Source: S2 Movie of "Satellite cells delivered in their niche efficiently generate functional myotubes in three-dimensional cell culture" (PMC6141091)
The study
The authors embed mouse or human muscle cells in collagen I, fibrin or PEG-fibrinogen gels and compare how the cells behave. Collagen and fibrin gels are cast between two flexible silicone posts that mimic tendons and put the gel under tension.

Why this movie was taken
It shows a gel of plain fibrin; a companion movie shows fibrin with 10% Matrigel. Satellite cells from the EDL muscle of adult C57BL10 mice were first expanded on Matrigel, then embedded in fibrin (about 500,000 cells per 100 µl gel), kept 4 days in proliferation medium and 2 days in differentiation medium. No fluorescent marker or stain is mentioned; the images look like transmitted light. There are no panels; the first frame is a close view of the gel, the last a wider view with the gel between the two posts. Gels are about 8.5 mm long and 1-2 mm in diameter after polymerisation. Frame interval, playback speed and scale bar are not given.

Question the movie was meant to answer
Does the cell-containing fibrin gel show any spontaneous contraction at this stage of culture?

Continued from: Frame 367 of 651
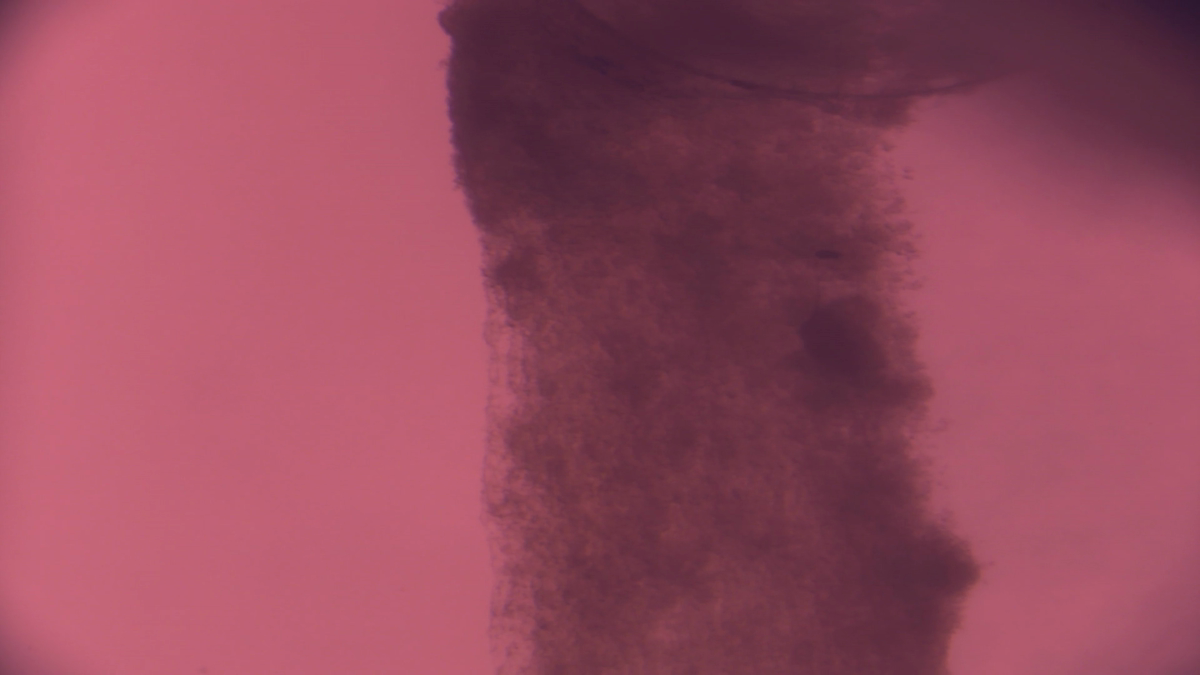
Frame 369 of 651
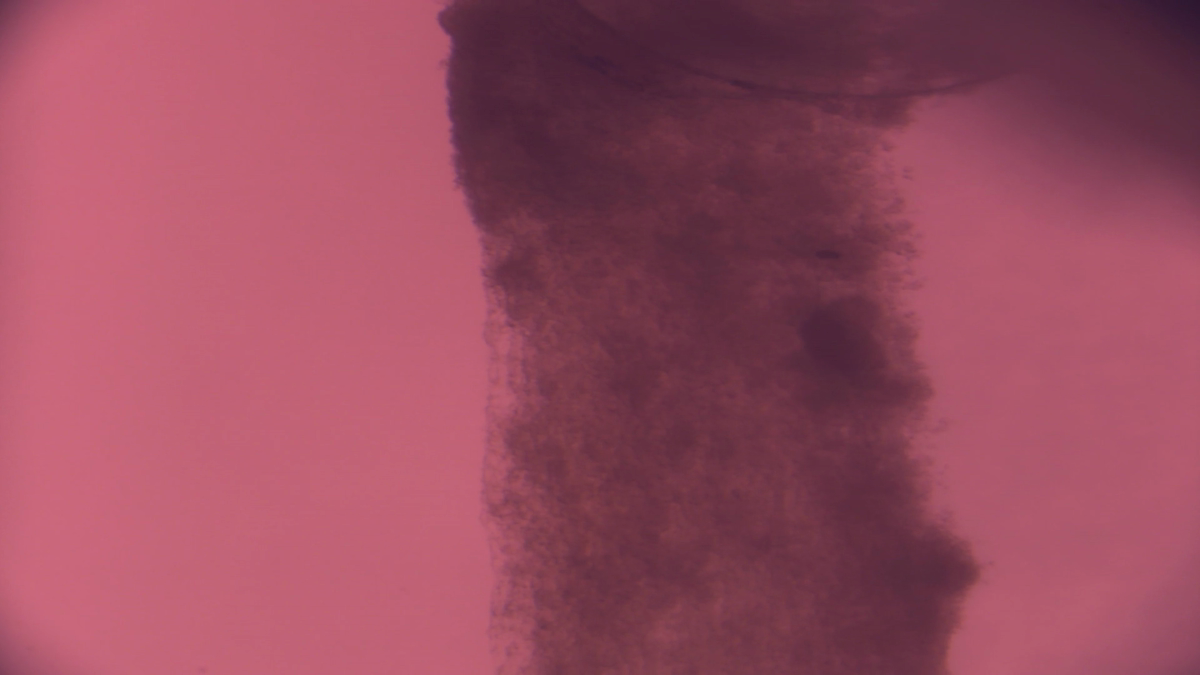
The muscle cells produce no visible twitch at the second anchored end. The dark mass inside the ragged margin, the small dark streak above it, the bulge lower down and the fine fringe all hold their spacing, and the gel does not pull away from the post's edge. The only notable difference is faint shading in the cell-free medium beside the gel, where no muscle could be acting, so it is an image effect rather than a sign of contraction.

Two frames probably cover less than a tenth of a second, so this adds almost nothing about how often the cells might fire. It shows only that neither a local tug nor a whole-gel pull large enough to see developed at this moment. Steady cell traction balanced by the post, immature myotubes and silent but mature ones would all still look like this.

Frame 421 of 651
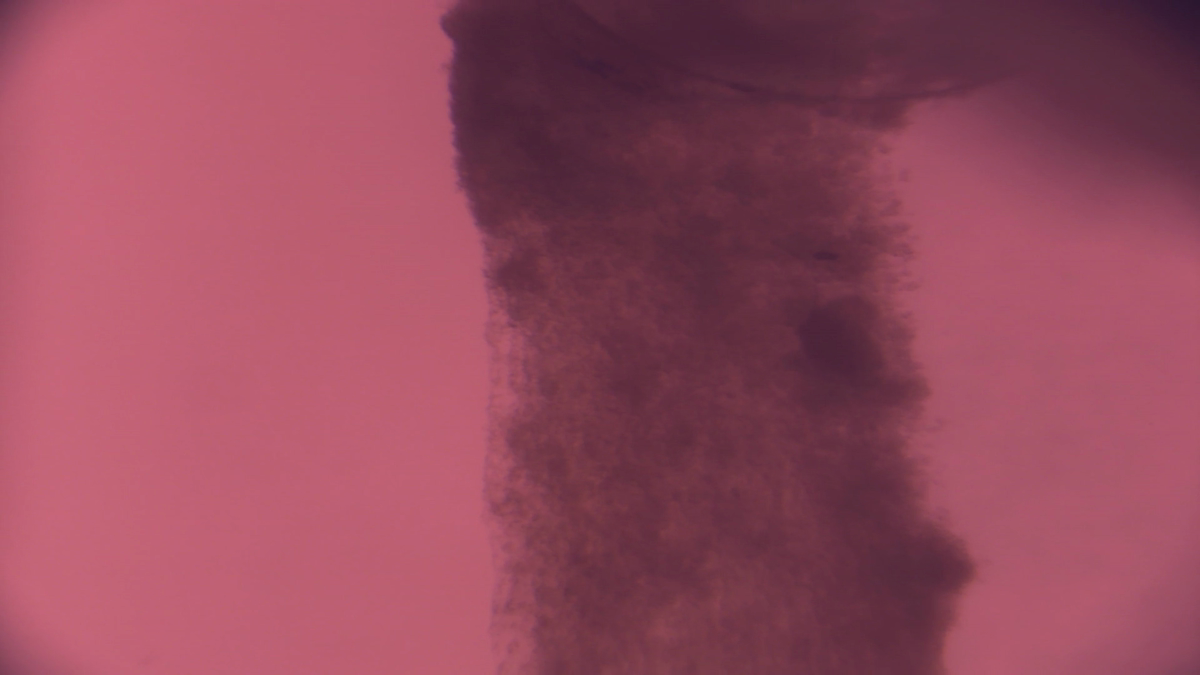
The muscle cells remain mechanically quiet for nearly the whole interval, probably another one to two seconds at ordinary video rate: the bulge, the dark mass and even the loose fringe show no tug and release, and the post is not pulled.

Only at the very end does the gel seem to draw in, with the bulge shifting slightly inward and toward the post while the post's edge shifts slightly toward the middle. This is probably the start of the camera zooming out, not contraction, because length and width shrink by a similar small proportion around the image centre. Muscle and gel hold nearly constant volume over a twitch, so active shortening should leave the width unchanged or increase it. The lengthwise streaks appearing far from the post are probably zoom blur rather than aligned myotubes. Rare or weak twitches, and steady traction held by the posts, remain possible.

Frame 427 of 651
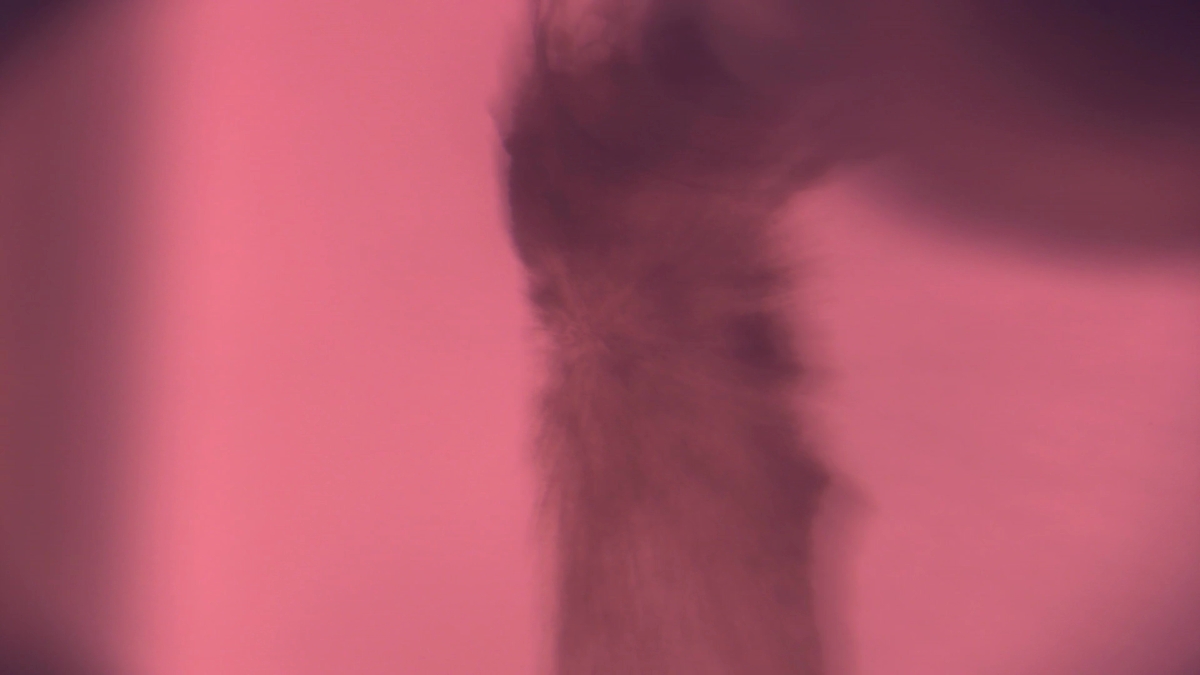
The muscle cells show no sign of contraction; the gel looks smaller because the observer is zooming out, as suspected from the last note. Its width and the distance from the post's edge to the bulge both fall by about a third, probably within a quarter of a second. A twitch cannot do that: muscle keeps its volume as it shortens, and wet fibrin could not expel so much water so quickly. The streaks now radiate from near the image centre, so they are zoom blur and say nothing about myotube alignment. A small twitch during these frames would be hidden.

The wider view does show how the cells are loaded. The gel continues past the arched line and beside the large dark silicone body, so it probably loops around some part of the silicone, and cell traction would pull that loop tight against it. Which part is flexible enough to bend under the pull is not yet clear. The straight shadow alongside the gel is probably a wall of the mould or dish.

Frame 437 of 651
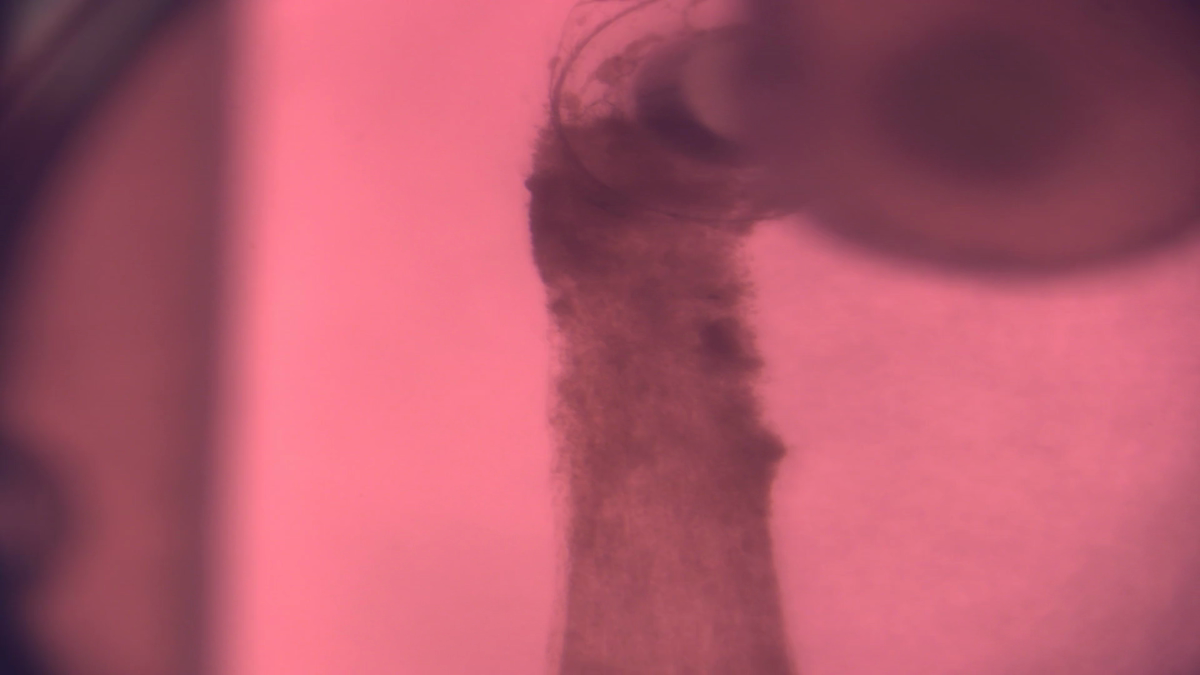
The muscle cells show no contraction: the gel is still between two zoom steps, and the second step shrinks its width and the spacing from the dark mass to the bulge by the same proportion, roughly a fifth. That brief pause, probably a quarter of a second, adds little about firing rate.

The sharper, wider view says more about how the cells are coupled to their anchor. The gel does loop round the silicone: it curves around a short rounded cylinder that projects from the larger body, and this cylinder is probably the flexible post itself. The loop is uneven. Dense, cell-rich gel ends beside the cylinder, and the outer turn is nearly transparent and crossed by fine curved strands. Fibrin may have been poorly filled there, torn under cell traction, or partly dissolved by plasmin, which myogenic cells can activate; the image cannot separate these. A weak attachment could transmit less of a twitch to the post, so a still post alone is poor evidence of silence, but the gel should still deform locally, and it does not.

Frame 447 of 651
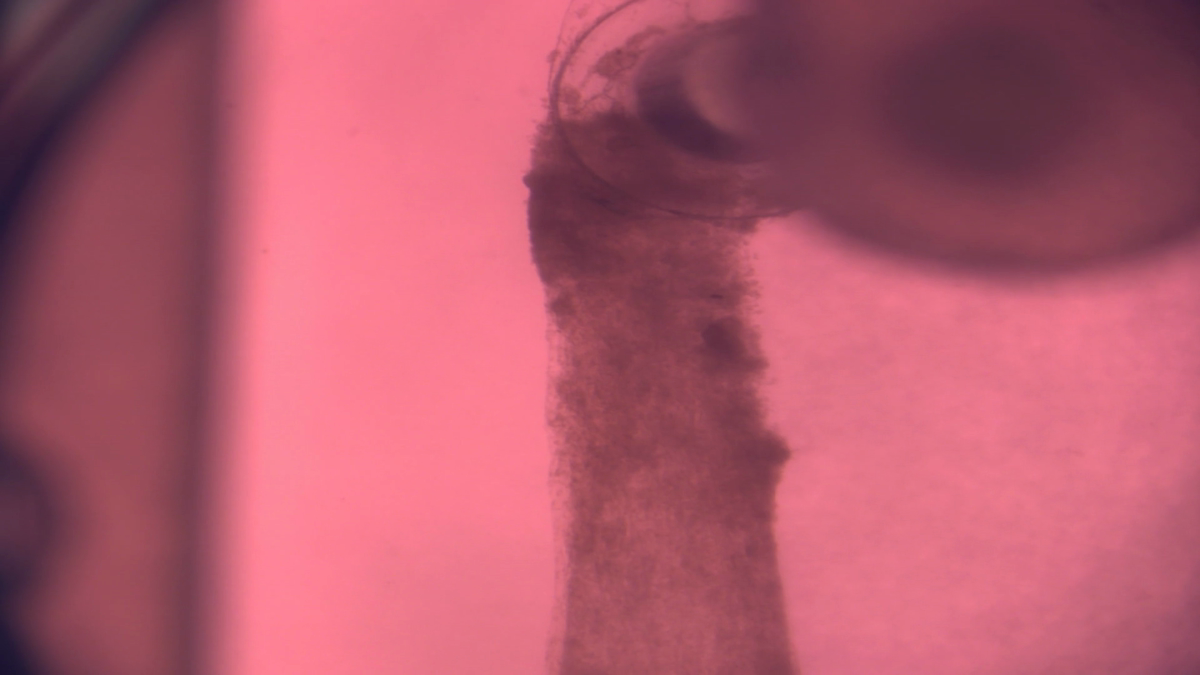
The muscle cells show no twitch over what is probably a third of a second. The gel and the out-of-focus wall beside it expand outward by about two percent at the very start, as the motion blur of the last zoom step clears, and then nothing moves. This is probably the zoom settling, not relaxation after a contraction: a relaxing gel would lengthen without widening, and the wall contains no muscle. A very small twitch during that first moment would be hidden, but the rest of the interval is clean.

The sharper view refines the picture of the attachment. The transparent zone around the silicone cylinder holds an irregular mesh with small dark clumps, probably cells or cell clusters on remnants of fibrin, which fits sparse or partly degraded matrix better than an empty gap. The smooth arc crossing both this zone and the gel is probably the rim of the post's end rather than a strand under load. The core remains granular, so aligned myotubes are still not demonstrated.

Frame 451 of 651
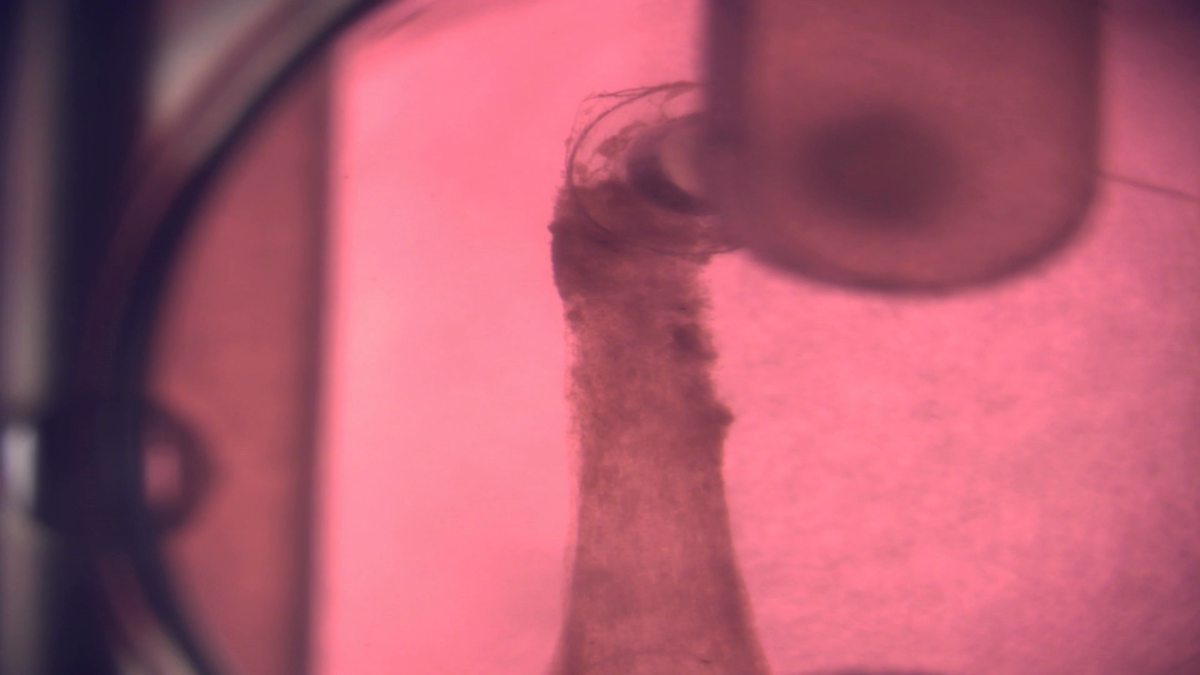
The muscle cells show no identifiable contraction: another zoom-out shrinks the gel's width, the spacing from dark mass to bulge, and the cell-free wall and silicone by about 30% within a few frames. Muscle shortening could not scale gel and plastic alike, but a small twitch would be hidden by this step.

The wider view shows how unevenly the gel is shaped. It is narrow for a long stretch below the poorly filled attachment and then flares toward the other end. Cell traction that compacts the free span, while the far anchor holds the end wide, could produce this, as could loss of matrix on the narrow side or uneven casting. The large rounded block beside the attachment is probably the rigid mount: the gel does not press on it but curves around the small cylinder projecting from it, with the fine curved strands outside. That cylinder is where any pull should show first, because a bending post would move there while the block stayed fixed. The myotubes themselves remain unresolved.

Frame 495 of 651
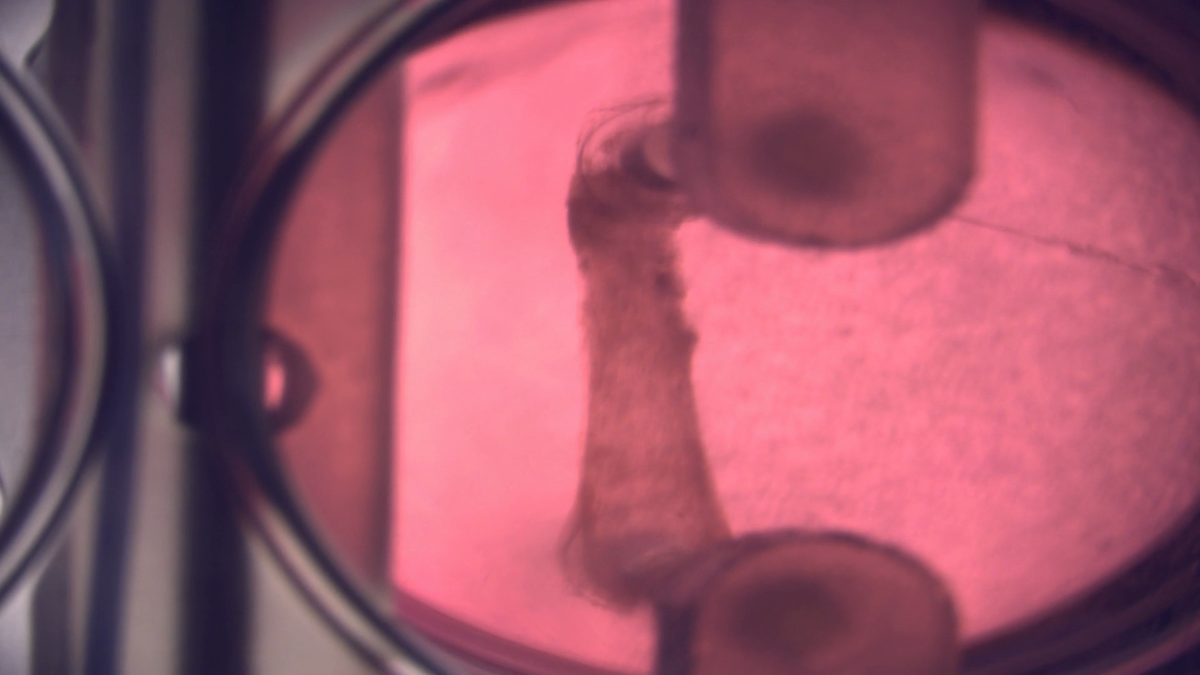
The muscle cells show no whole-gel contraction in what is now the most direct view of it, with the gel and both anchors visible together. Once the zoom ends, the small silicone cylinder at the sparse attachment, the ring around it, the gel's narrow waist and its bulge stay unchanged for probably about a second at ordinary video rate. The cylinder matters most: it is probably the flexible post, and in the companion gel with Matrigel it swings repeatedly while the large block behind it stays fixed. The final shift carries gel, anchors and the cell-free well wall equally, so the dish was moved. At this lower magnification, however, a weak local tug would be harder to see.

The gel widens into a denser foot around the far anchor, while the near attachment remains sparse. The gel's narrowest width is roughly a fifth of its length, within the proportions reported after polymerisation, so cell-driven compaction need not have been dramatic. Without an earlier image, casting, compaction and fibrin loss cannot be separated as causes of the taper.

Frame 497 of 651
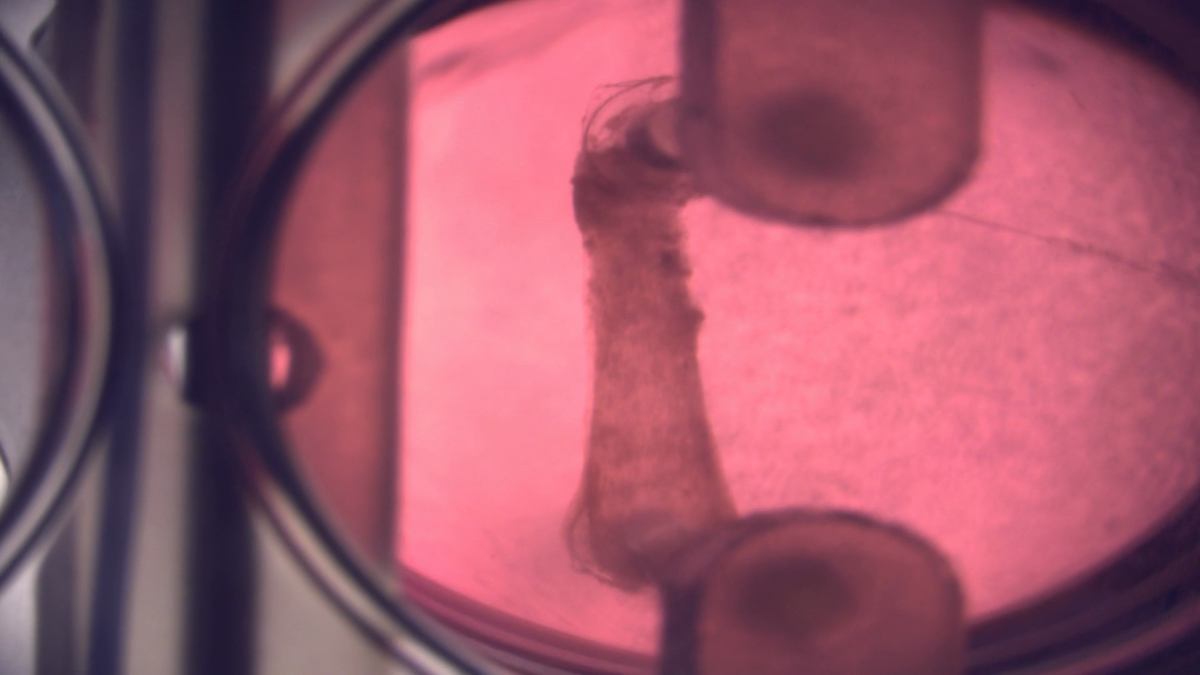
The muscle cells show no contraction; the observer is still sliding the dish, continuing the shift that began in the last interval. The gel, the small cylinders that anchor it, the large silicone blocks and the cell-free well wall with its droplet all travel almost the same distance in the same direction, while a fine line in the background stays almost in place, probably because it lies on the microscope stage. A contraction should instead bend the cylinders toward each other or pull one part of the gel toward another, yet their spacing, the waist and the bulge below the sparse attachment are all unchanged.

The fine strands and ring around the near cylinder move with it and keep their curve, so they appear attached to the post or gel, though this says nothing about how much force they carry. The interval is probably under a tenth of a second, and a weak local twitch could be lost in the movement, so the evidence for silence hardly changes.

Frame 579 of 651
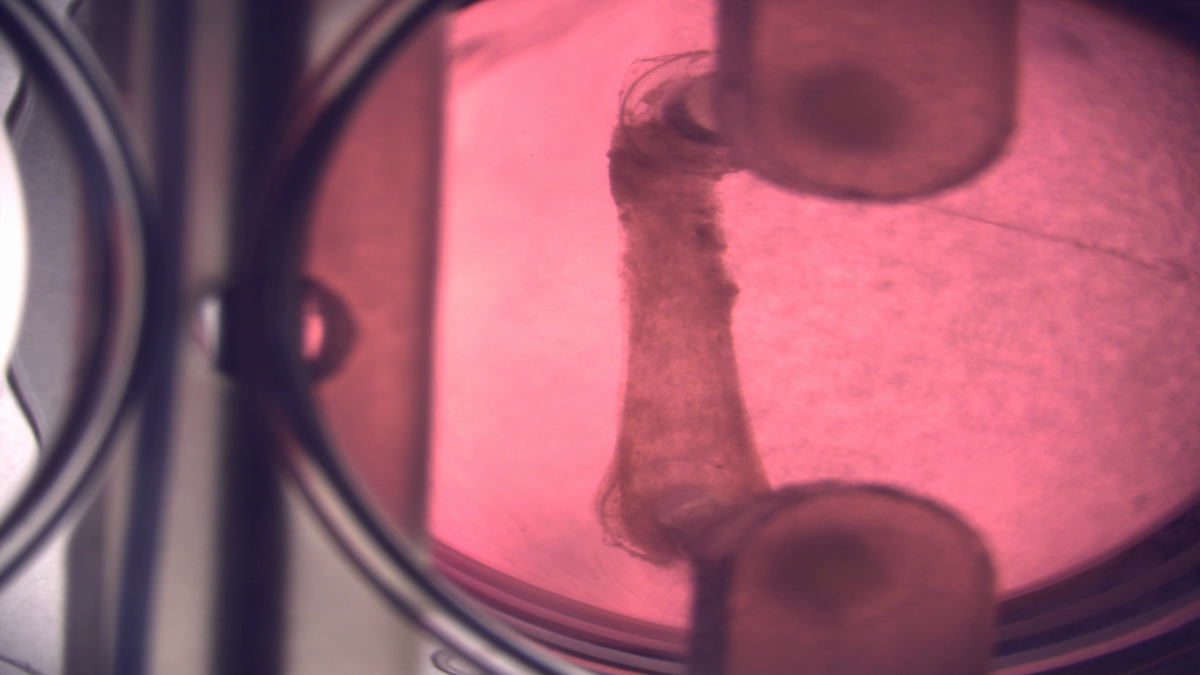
The muscle cells produce no visible contraction. The dish finishes sliding early in the interval, carrying gel and anchors together, and then everything holds still for probably about two seconds at ordinary video rate. In that time the small cylinders that the gel loops around, their rings, the waist, the bulge below the sparse attachment and the loose curved strands all keep their positions to about half a percent of the gel's width. This is the longest settled view of the whole gel so far, and it further weakens the case for frequent, coordinated contraction. A weak tug could still be missed, and steady traction, immature myotubes or silent mature ones would look the same.

Curved bands now show more clearly in the foot at the far anchor. They are probably outlines of the second silicone cylinder and its ring seen through the gel, perhaps with folds of gel around them, so they mark where the gel wraps its anchor. They cannot be sarcomere striations, which are only about two to three micrometres apart and far too fine for this magnification. Sarcomere assembly therefore remains untested here.

